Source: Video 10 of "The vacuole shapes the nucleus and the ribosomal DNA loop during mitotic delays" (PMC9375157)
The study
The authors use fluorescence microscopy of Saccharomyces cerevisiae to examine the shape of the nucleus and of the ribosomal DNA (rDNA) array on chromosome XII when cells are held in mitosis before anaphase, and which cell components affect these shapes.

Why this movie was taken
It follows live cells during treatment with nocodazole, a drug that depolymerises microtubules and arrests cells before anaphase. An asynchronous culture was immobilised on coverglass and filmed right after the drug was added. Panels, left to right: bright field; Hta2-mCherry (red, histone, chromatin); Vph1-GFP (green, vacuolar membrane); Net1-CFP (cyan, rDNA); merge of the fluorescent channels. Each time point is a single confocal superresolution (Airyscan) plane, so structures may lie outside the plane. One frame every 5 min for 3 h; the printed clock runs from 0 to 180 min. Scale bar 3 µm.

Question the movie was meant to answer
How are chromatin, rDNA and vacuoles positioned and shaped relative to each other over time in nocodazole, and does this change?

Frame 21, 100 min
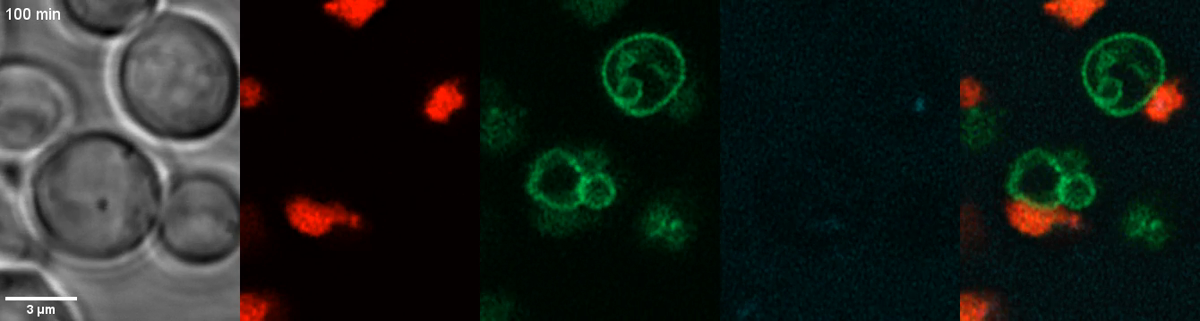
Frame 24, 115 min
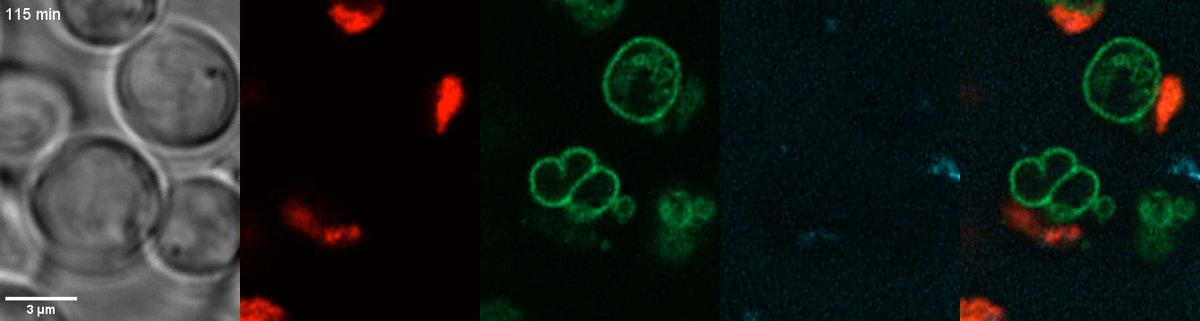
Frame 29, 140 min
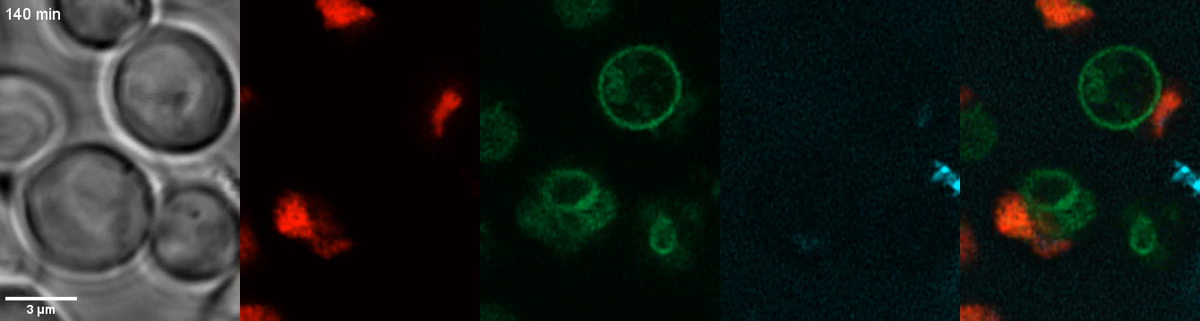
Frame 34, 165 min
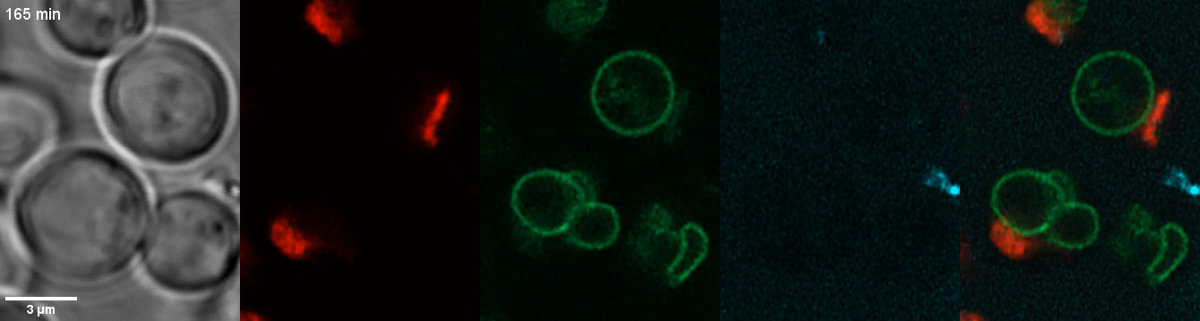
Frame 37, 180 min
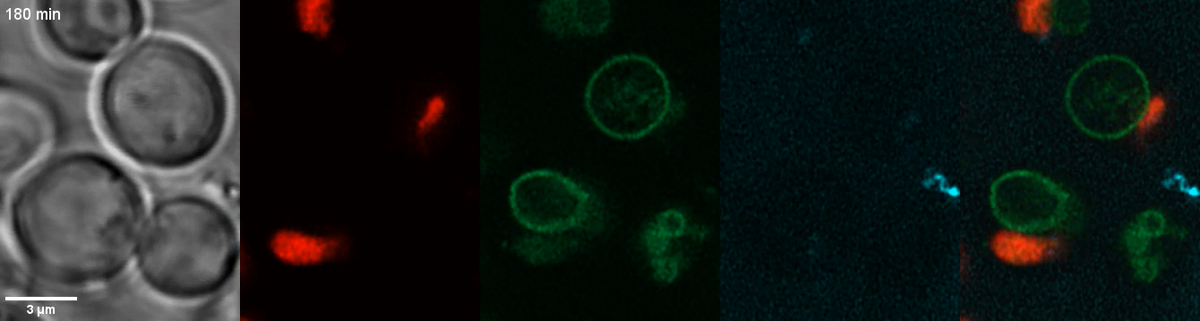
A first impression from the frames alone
A thin chromatin strand runs under a small vacuole lobe wedged beside the bulk chromatin. Frames: at 155 min Hta2 is a compact body on the side away from the bud. A very thin, dim strand about 1.3 µm long leaves its lower corner toward the bud. A round Vph1 lobe about 1 µm wide sits between the body and a larger bud-facing lobe, and the strand passes directly beneath it. A faint strand and haze remain at 160-165 min, and a dim arm is back by 170 min. Known: in nocodazole arrest the nucleolar part of the nucleus can extend and bend, and vacuole can occupy the space under the resulting loop (PMC10298490). Inference: this may be that arrangement seen edge-on, with a narrow nuclear finger passing around a vacuole lobe. The notes treated these lobes mainly as a focal shift and did not link the strand to the small lobe. Net1 is not detectable here, so the strand may instead be a chromosome arm or the grazing edge of a chromatin sheet.

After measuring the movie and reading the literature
Thin chromatin arm skirting beneath yeast vacuoles
In one arrested yeast cell a very thin arm of chromatin shows for two time points between the vacuoles and the cell edge, most likely a single-plane view of the vacuole-wrapping nuclear extension that the paper already describes.

Budding yeast held before anaphase by nocodazole grow extra nuclear envelope around the nucleolus, and the resulting extension bends round the vacuole. The question was whether a thin Hta2 strand beneath a small vacuole lobe in Video 10 is real and means more than that.

What cannot be tested comes first. There is one plane per time point, no envelope marker and no distal chromosome XII tag, so depth, envelope and content of the strand are open.

The strand is real, in one cell and two frames. At 155 min it is about 1.3 µm long, 19-31 grey levels over a background of 5.0 (SD 0.33), and 0.17-0.25 µm wide; it recurs at 160 min and gives way to a broader arm at 165-170 min. The Vph1 lobe is 1.01 µm wide, 0.38-0.46 µm above the strand.

A special role of the lobe is not supported. The wedged arrangement exists in one frame. At 160 min the line lies under a larger lobe. Small lobes lay near the chromatin in at least six frames, and only one of these had a thread.

The general reading fits better. A bud-facing arm occupies the place before and after. Net1 is detected in this nucleus in 9 of 12 frames from 125 to 180 min, clearly stronger in the bud-facing half in five; in the other four it is not. It is undetectable at 155-165 min, so the strand is not shown to contain rDNA. The strand follows the inner cell edge, with haze on its vacuole side. An extension pressed between vacuole and cortex, seen edge-on, is inference. The in-plane Hta2 sum halves between 150 and 165 min, consistent with a shifted plane.

Video 7 shows thin Hta2 tails in two of two cells; in the lower one the tail lies in a Sec61-lined extension round a dark space and is Net1-poor at 115-125 min. Video 5 shows a thin handle at a different depth from the bulk.

The source paper covers the structure: the Video 10 legend, a thin arc round a lobed Vph1 vacuole in Figure 4G, small vacuoles under a loop in S4A, squeezing and fingers in S5E-G, Hta2 beyond Net1 in 2H, and the models in Figure 8. PMC9107791 saw nuclear protrusions curling round the vacuole by electron microscopy.

Verdict: a genuine but ordinary view of a described structure. Only this unmentioned frame is left as new, and lobe-driven thinning is unlikely.

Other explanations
(1) Grazing edge of a sheet, cup or ladle rather than a finger: about 45%, a subtype of the best explanation. For: one-sided haze, the broad sheet with holes at 135 min. Against: a clean narrow line. One plane cannot decide.
(2) Non-rDNA chromosome arm, such as distal XII, inside the extension: about 30% for the content; compatible with the best explanation. For: no Net1 in 2 of 2 frames; in the upper cell of Video 7 Net1 mostly sits near the base while the Hta2 tail continues beyond it (by eye); Figures 5F and 2H show Hta2 beyond Net1. Against: Net1 is lost from the whole in-plane nucleus at 155-165 min, and Video 7's lower strand is also Net1-poor at 115-125 min after carrying Net1 at 65-105 min, so absence is weak evidence.
(3) The small lobe itself shapes the strand: about 5%. For: position in 1 frame; the drift-aligned Net1 patch of 140 min falls about 0.3 µm from the later lobe centre. Against: thin at 160 min without it. A wider search (frames 16-37) found lobes of 1.2 µm or less within 0.35 µm of the chromatin in 6 frames (85, 90, 100, 125, 135, 155 min); the extension was thread-thin in only 1 of these 6. Those earlier lobes lay at the arm's side or tip, not wedged by the body, so the exact arrangement is n = 1.
(4) Noise, compression or bleed-through: under 2%; no matching Vph1 line (7-10 grey levels).
(5) Focal shift with no thin structure at all: under 10%; it explains change between frames, not a sharp line.

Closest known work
Nearest: PMC9375157 (source; opened, passages and figures). Same drug, markers and arrangement, including a thin Hta2 arc round a Vph1 vacuole; what is left is only one unmentioned view, a Net1-negative thread beside a 1 µm lobe in one frame. PMC10298490 (review, same group; opened): finger-like projection bending to a handle, vacuole beneath, envelope ladle accommodating vacuoles; no single-cell strand. PMC9107791 (independent group; opened, passages): electron microscopy in nocodazole shows tongue-like nuclear protrusions curling round the vacuole; fixed cells, no Hta2/Vph1 time course. PMC12090705 (not opened, search abstract only): envelope evaginations with rDNA after Nem1 loss; different cause.

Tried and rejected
Lobe dependence: not supported (1 of 6 frames with a near small lobe had a thread; 1 frame had a thread without it). The wider search starts at y 185 and misses some lobes visible at 80 and 95 min, so 6 is a minimum. Net1 on the strand: negative with a positive control. The first Net1 search was not confined to the nucleus; at 135, 145, 150 and 170 min its maxima lay outside the chromatin outline, so I replaced it with the masked test. That test weakened the claim that Net1 always sits in the bud-facing arm, since in 4 of 9 positive frames the other half is about equal or stronger. A scripted hole in Hta2 at 135 min (80,210) had no Vph1 ring and was not tied to the lobe. The Video 7 width script used a clipped window; values at y 98-99 are unreliable and later frames followed the wrong part, so strand counts there are by eye.

